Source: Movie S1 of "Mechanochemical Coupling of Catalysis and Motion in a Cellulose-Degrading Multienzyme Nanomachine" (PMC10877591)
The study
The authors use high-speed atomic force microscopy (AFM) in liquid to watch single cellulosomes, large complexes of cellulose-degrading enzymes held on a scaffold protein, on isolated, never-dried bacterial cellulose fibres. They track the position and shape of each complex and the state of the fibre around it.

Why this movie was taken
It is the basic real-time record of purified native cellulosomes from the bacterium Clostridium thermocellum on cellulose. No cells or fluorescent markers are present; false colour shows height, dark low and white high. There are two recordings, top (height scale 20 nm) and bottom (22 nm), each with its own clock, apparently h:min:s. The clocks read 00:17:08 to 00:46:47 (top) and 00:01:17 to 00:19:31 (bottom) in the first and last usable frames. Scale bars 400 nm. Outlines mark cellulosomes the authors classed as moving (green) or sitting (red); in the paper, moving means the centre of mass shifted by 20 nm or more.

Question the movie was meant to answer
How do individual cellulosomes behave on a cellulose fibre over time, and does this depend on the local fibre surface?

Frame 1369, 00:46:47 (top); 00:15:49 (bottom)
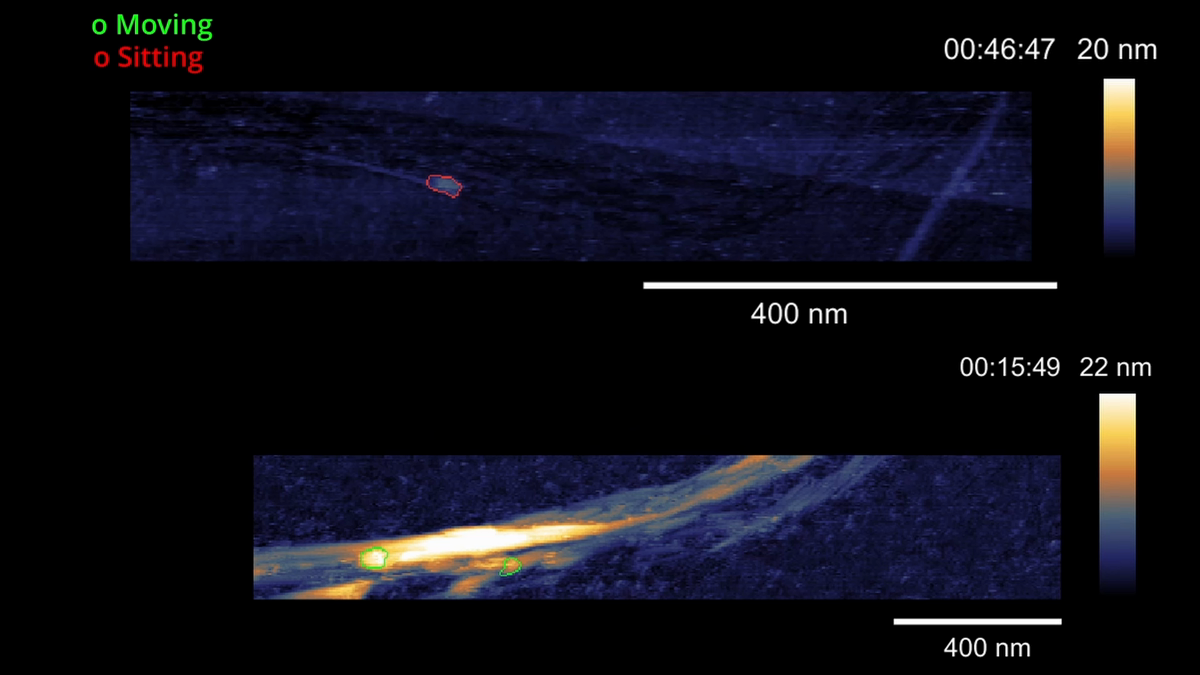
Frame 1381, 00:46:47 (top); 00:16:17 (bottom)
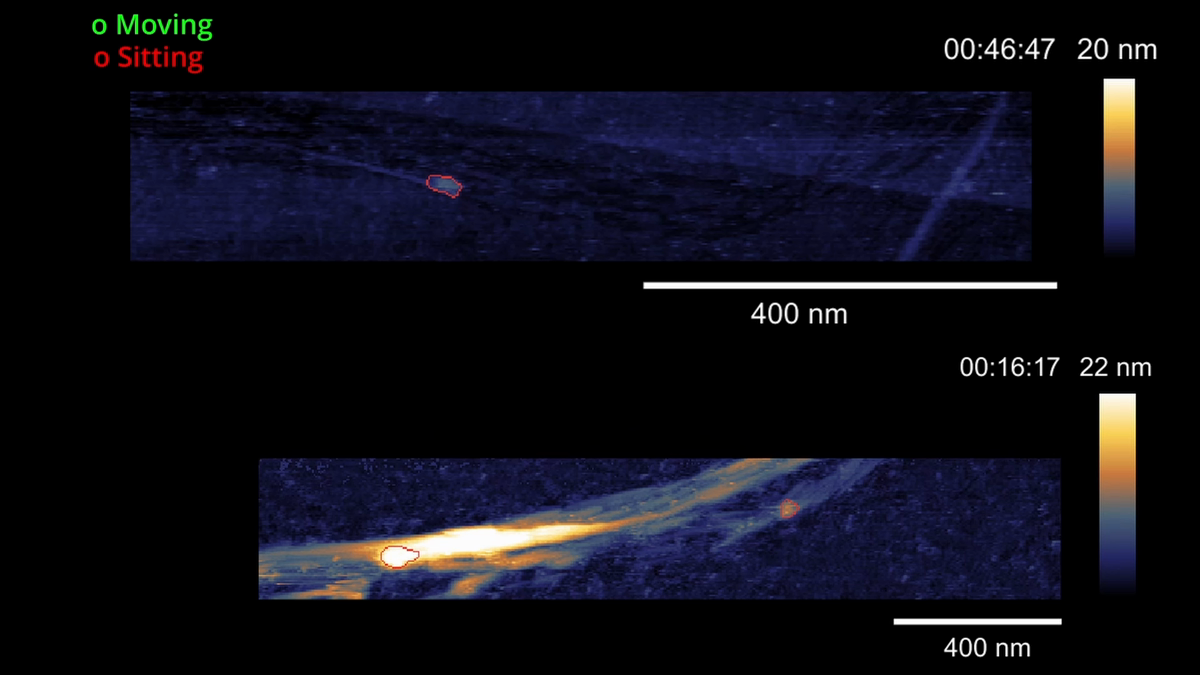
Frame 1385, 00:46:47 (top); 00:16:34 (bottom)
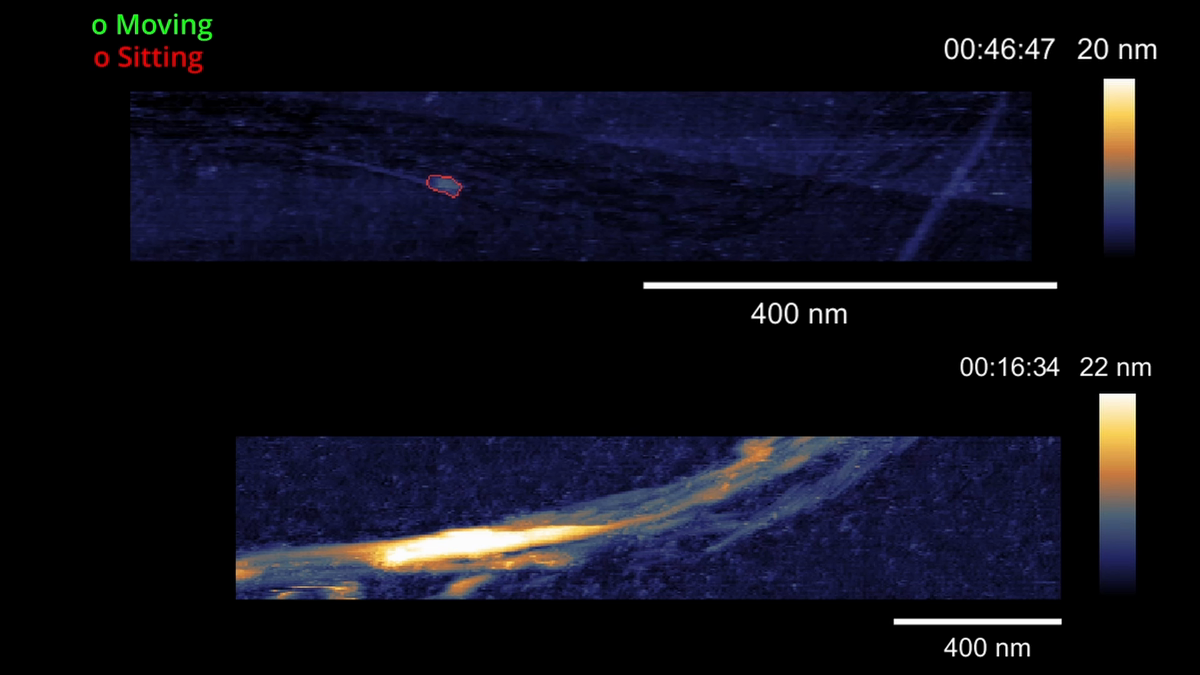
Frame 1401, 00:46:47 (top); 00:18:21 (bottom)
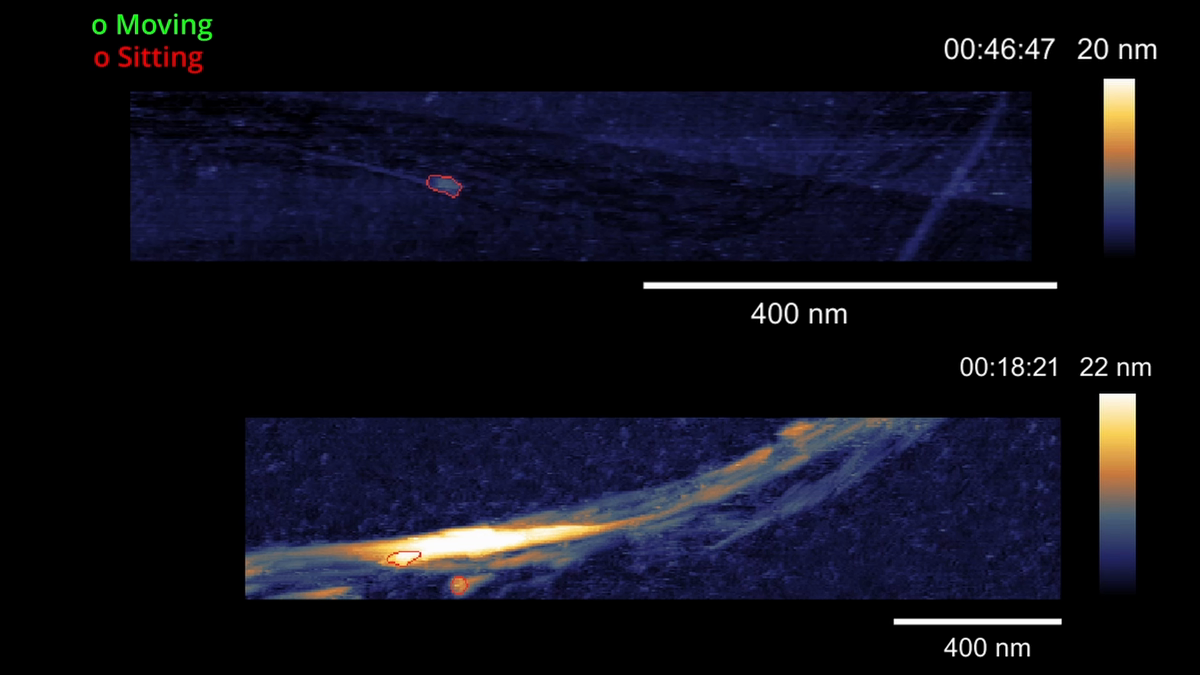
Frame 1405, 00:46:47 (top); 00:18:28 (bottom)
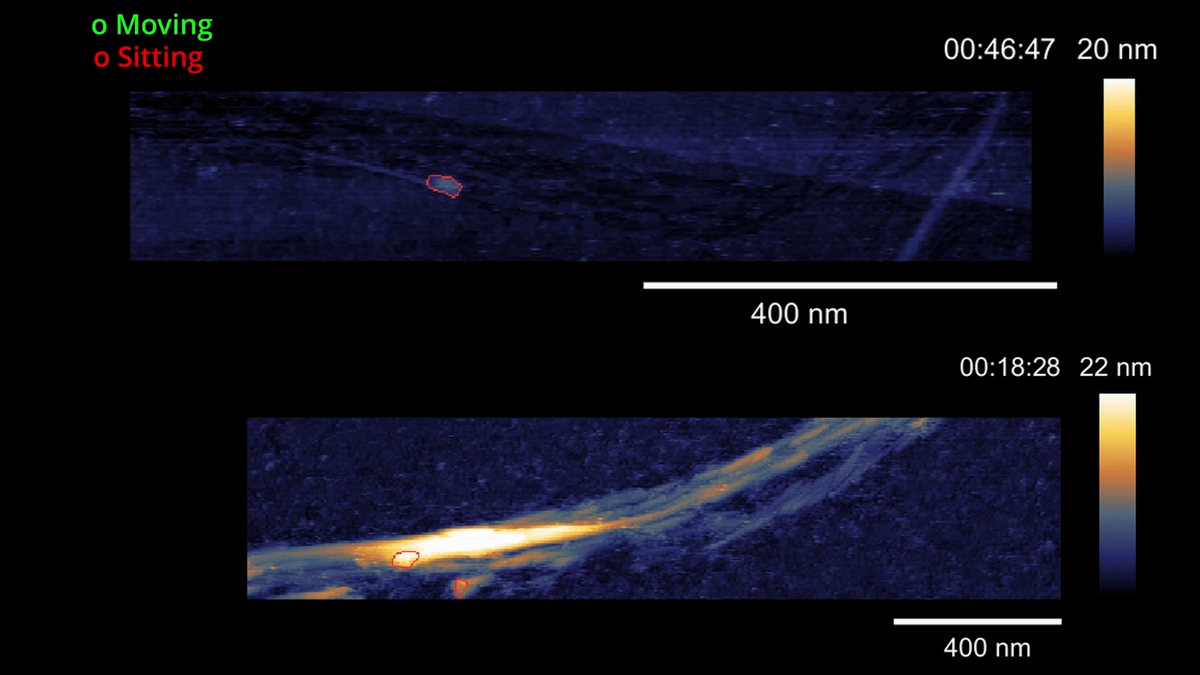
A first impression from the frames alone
A cellulosome gains bulk as it travels with a receding strand end. Seen in frames: the complex rides at the strand end with only lower cellulose behind it. Its body grows from about 45 nm to about 65 nm across and reaches the height ceiling at the core. Inference: instead of only converting cellulose to soluble sugar, the assembly may roll up or gather loosened microfibrils and other complexes, so part of the receding strand would be packed mechanically, not hydrolysed. That could explain why a whole multi-chain strand goes faster than one complex should digest it. Merging alone or tip-driven ploughing would look similar.

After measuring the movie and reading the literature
Enzyme lump grows as cellulose strand shrinks
In one recorded event, a lump at the retreating end of a cellulose strand became several times bigger, mostly around the moment a second lump appeared beside it, but height images cannot show whether it gained more enzyme or rolled-up cellulose.

Does a cellulosome, riding the end of a shrinking cellulose strand, swell because it packs up the cellulose it removes? The deciding tests, separate labels and several tip forces, do not exist here, and the knockout control movie was not measured. Cause is therefore untested.

The swelling itself is seen. From 15:01 to 15:56 on the bottom clock a body moves toward the tall core and the strand behind it stays lowered. Above the earlier surface it holds 1.8k nm3 at 15:01, 5.8k at 15:14, 3.7k at 15:21 and 14.1k at 15:49, and widens from about 45 to 67 nm. Graphite and fibre controls make simple drift or rescaling unlikely. From 15:56 the height scale clips, and part of the rise to the ceiling is higher ground.

The swelling is not steady. At 15:35 the authors outline two touching bodies; at the next shown scan there is one. Scans are missing, and the implied speed, about 3 nm/s, is several times the paper's typical 0.5 nm/s. A single travelling complex is not secure.

What fills it? From 15:21 to 15:49 gain and strand loss are both about 10k nm3, as packing would give and as added complexes could give. For added complexes: the largest outlined gains elsewhere reach 6-8k, and an 8k lump comes and goes at this site near 17:58. Against them: the two bodies sum to only 6.1k, the median of 18 outlined gains is about 2k, and the detector used missed this event's own steps. Against packing: the body shrinks during further strand loss and no raised residue is detected at 17:30.

Growth at a receding end occurs in 2 of 2 further events measured, both in Movie S2; steady growth in neither. In S2e the body jumps from at most 3.4k to 7.0k in the step when 6.4k of strand goes, then stops growing. In S2f it rises early, levels off during further recession, then shrinks. No merging was seen in either, and they may not be independent of this recording.

The source describes such bodies as single, shape-changing motors and, in what I read, does not discuss growth or merging. Earlier papers from the group report clusters of free cellulases stripping fibrils together and loosened fibrils removed by the tip. What is new is only the volume record.

Several complexes meeting at a strand end is the leading reading (about 45%); packing (20%) and shape change of one complex (20%) remain open.

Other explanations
1. Gathering or rolling of loosened cellulose, about 20%. For: from 15:21 to 15:49 body gain (about 10.4k) equals strand loss (about 10.4k), with net volume only -3.3k at 15:49; in S2e the jump falls in the same step as strand loss, though the gain over the earlier body is about 3.6k against 6.4k lost. Against: added complexes would give the same balance; no steady rise before 15:35; falling body volume during later loss (17.7k to 24k); no raised residue at 17:30; S2f levels off and shrinks.
2. Shape change, height change or tip broadening of one complex, about 20%. For: the authors report elongated/compact switching; S4a appears to swell repeatedly (by eye); here volume fell from 5.8k to 3.7k in 7 s. Against: a lasting several-fold rise is large for this alone. A volume series on S4a, the test needed, was not run.
3. Tip-driven displacement of a loosened strand, about 10%. For: the group's 2021 paper reports cellulosome-loosened fibrils removed by the tip, and streaks appear on the lower-left strand at 16:10-16:41. Against: the body keeps to the strand track over scans. Not testable without forces.
Remaining 5%: image-processing effects. Simple drift or rescaling is unlikely: graphite offsets were subtracted and a fibre control area moved by at most 0.5 nm through 16:17, against gains of several nm; it moved -1.1 nm at 16:41, so that scan is less reliable.

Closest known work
Nearest opened: PMC10877591 (source): same motion, whole-microfibril removal and shape changes; differs in treating bodies as single complexes without a volume record. PMC9442579 (passages opened): transient clusters of three to four free cellulases assemble, move together and strip a fibril; same idea of joint action, but free enzymes. PMC8576811 (passages opened): cellulosome splits fibres, volume falls in steps, loosened fibrils become mobile and the tip removes them; mentions unproductive collision clusters; no enlarging body at a strand end in the passages read. Seen only as abstracts: PMC6145945 (chitinase peeling a chain as it moves), PMC4828794 (exoglucanase peeling microfibrils). Left as new: only the stepwise volume record of a body at a strand end, in three events of uncertain independence and unknown composition.

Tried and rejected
First height calibration included text above the colour bar (corrected in 24). Filling the authors' dotted outlines gave broken shapes, so volume differences were used. A strand-end threshold failed because the substrate stays above 8 nm. First S2f scale was wrong, grid lines taken for the bar (redone in 31). Total volume in S2e/S2f is no mass balance: bodies enter at the edge and S2e clips. The scan-to-scan detector missed the main steps of this event, so its list is a range, not a census. S2 clock crops missed the digits. Bodies below about 300 nm2 dropped. S4a volume and the knockout control were not measured; with at most one spare call after the first submission, I did not risk another run.

